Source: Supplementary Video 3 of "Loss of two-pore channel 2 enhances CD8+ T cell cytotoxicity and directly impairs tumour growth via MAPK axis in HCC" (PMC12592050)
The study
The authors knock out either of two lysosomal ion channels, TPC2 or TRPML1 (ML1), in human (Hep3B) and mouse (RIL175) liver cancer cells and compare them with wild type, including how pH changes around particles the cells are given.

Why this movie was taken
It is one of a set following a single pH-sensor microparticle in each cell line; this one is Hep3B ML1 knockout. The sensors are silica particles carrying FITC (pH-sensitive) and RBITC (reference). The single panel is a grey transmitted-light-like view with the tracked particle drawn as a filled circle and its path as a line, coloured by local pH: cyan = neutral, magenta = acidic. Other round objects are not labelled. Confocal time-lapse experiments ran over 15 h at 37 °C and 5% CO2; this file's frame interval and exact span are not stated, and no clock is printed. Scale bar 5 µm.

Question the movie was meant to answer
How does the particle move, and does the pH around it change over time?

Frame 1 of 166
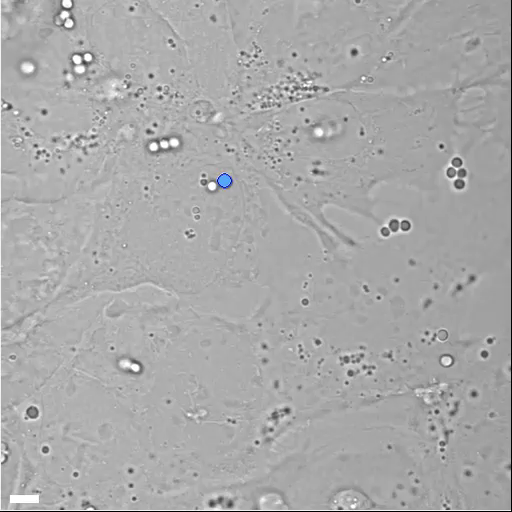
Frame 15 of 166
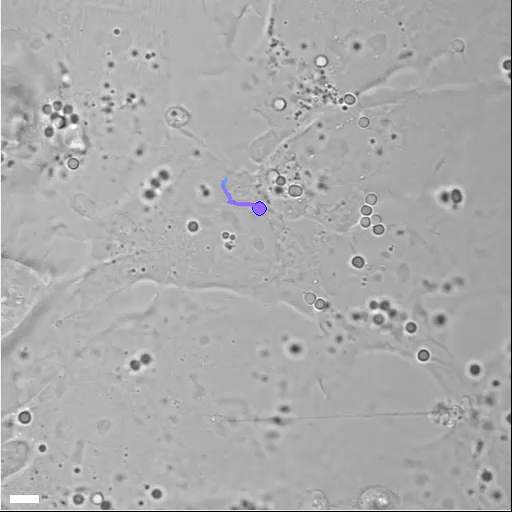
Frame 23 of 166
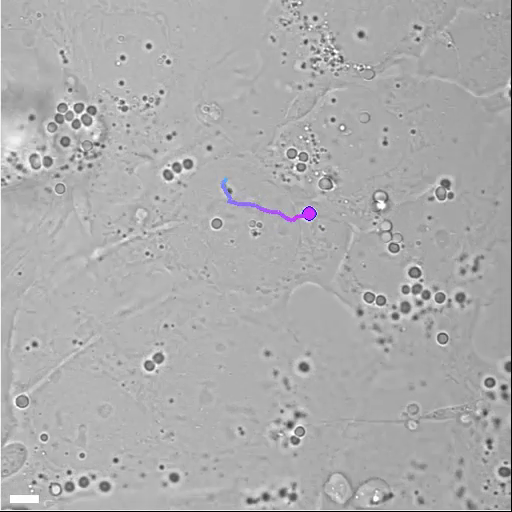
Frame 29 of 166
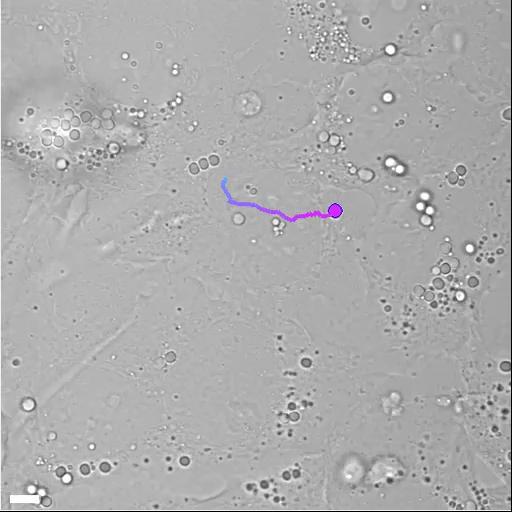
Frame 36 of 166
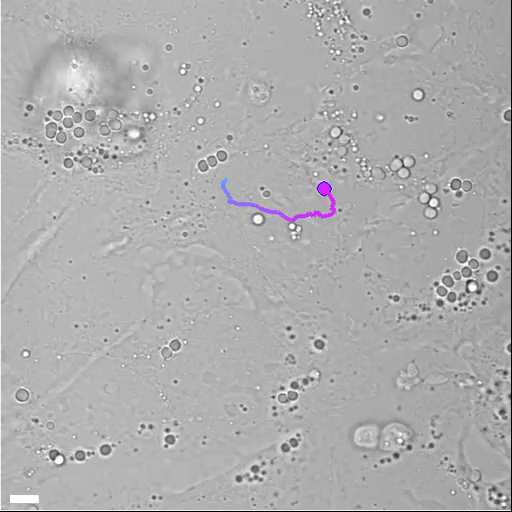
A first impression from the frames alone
The sensor's first partner leaves it and appears to join the triplet, making the later four-particle group. Seen: the touching particle is separate by frame 10, stays isolated through about frame 76, lies just beside the triplet by about frames 95-104, and a tight quartet is present by frame 131. The triplet stays a straight rod while rotating to about frame 81, then becomes a compact triangle. Inference: separate particle compartments may converge and perhaps tether or fuse, with a change from chain to compact packing. Identity across sampled frames is likely but not proven. The group disperses near frame 166, which argues against a tight shared compartment.

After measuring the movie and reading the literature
A lone particle joins a trio, then separates
In one cell region of one movie, a particle that began beside the tracked pH sensor was followed to a three-particle chain and came into contact with it, but the group soon re-packed and came apart, so lasting fusion is unlikely while the cause of the gathering is untested.

What cannot be decided comes first: without a membrane label, this movie cannot show whether joined particles share a compartment, and the cause of their gathering was not tested.

The observation itself holds, for one event in one movie. The particle touching the sensor in frames 1-5 parts from it at about frame 6. A single-particle track follows it without a gap from frame 16 to about 124; earlier and later frames rest on eye inspection and a group tracker. The neighbouring trio keeps near-contact spacing, about 11 px or 2 µm, as a nearly straight rod to about frame 84, bends at about 88-96 and is a triangle by about 104-114. The gap from the lone particle to the trio falls from 39 px at frame 84 to 19 at 100, pauses at 17-19 until about 124 and closes to 11 at 136-140. Contact is a little later than frame 131.

Lasting fusion is poorly supported. The four form a zigzag chain at 140-146, re-pack at 152-161 and spread at 163-166 as the cell changes shape. At the end only two separate particles are clear, so I cannot say where all four went. I favour separate compartments gathered by ordinary transport and cell-shape change (about 60%).

Several measurements weaken that reading. At frames 85-107 the lone particle and the pair moved oppositely in y, so one common flow does not explain the approach. The paused gap could be a tether. The correlations I computed are inflated by the tracker's shared shift and are not used. Crowding by small granules was judged by eye.

By eye, a wild-type Hep3B group packs, forms a chain, packs again and scatters, but counts of touching particles did not confirm compaction. Of five other movies opened, two were examined closely; none was used to follow a single joining particle. Whether the knockout matters is untested.

The source-paper passages, Figure 1 and supplement text I read do not mention this; the supplementary Figure S1 images were not opened. The nearest opened paper uses the same type of sensor and treats contacts as a tracking problem in the passages read. Endosome gathering in a perinuclear cloud is known. What is left as new is one described event. Timing is uncertain: the stated 2 min interval and the plotted 490 min span disagree for 166 frames.

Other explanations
1. Lasting adhesion or tethering of particles or vesicles, about 20%. For: stable triplet spacing, paused gap, positively charged PAH coat. Against: the quartet re-packs and spreads. A temporary tether is compatible with all measurements.
2. Fusion into a shared compartment, about 15%. For: contact spacing at 134-140. Against: sliding and separation afterwards; a loose shared compartment that later splits is not excluded without a membrane label.
3. Identity error, about 3%. Against: gap-free detector track 16-124 and by-eye continuity; weakest at frames 1-15 and 124-140.
4. Particles at different heights only appearing to touch, about 2% for the whole event. Focus shifts are large, so exact contact frames are uncertain, but not the approach from 39 to 11 px.
Separately, an ML1-knockout-specific effect is untested: one field per genotype, and similar re-packing is seen by eye in wild type.

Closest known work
Nearest opened: PMC9052195 (passages), same type of silica FITC/RBITC sensors tracked in MDA-MB-231 and MCF-7 cells. Same: live tracking of internalised particles, contacts between particles recognised. Differs: in the passages read, contacts are a source of tracking error in simulations; joining, re-packing and separation are not described.
PMC4930482 (passages opened): late endosomes gather in a perinuclear cloud retained by RNF26. Same: gathering of endolysosomal compartments. Differs: small vesicles, minutes-long recordings, no micron-sized particles.
PMC2699028 and PMC10354229: abstracts only.
Left as new: only the by-eye and tracked description of one particle joining, and then leaving, a group over hours.

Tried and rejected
First detection run left no output. Joint assignment tracking lost the triplet soon after frame 15 and, at frames 1-3, started on wrong objects; only its nearest-gap values where independently confirmed agree with a check. Group-template tracking misplaces the top triplet member at 84-100 and fails after about 146. Displacement correlations were dropped because of the tracker's shared shift, and the net displacements went against simple co-flow. The wild-type touching count showed no clear compaction. Registration for drift may be locked to the overlay. An identity swap at the frame 62 focus jump was rejected.

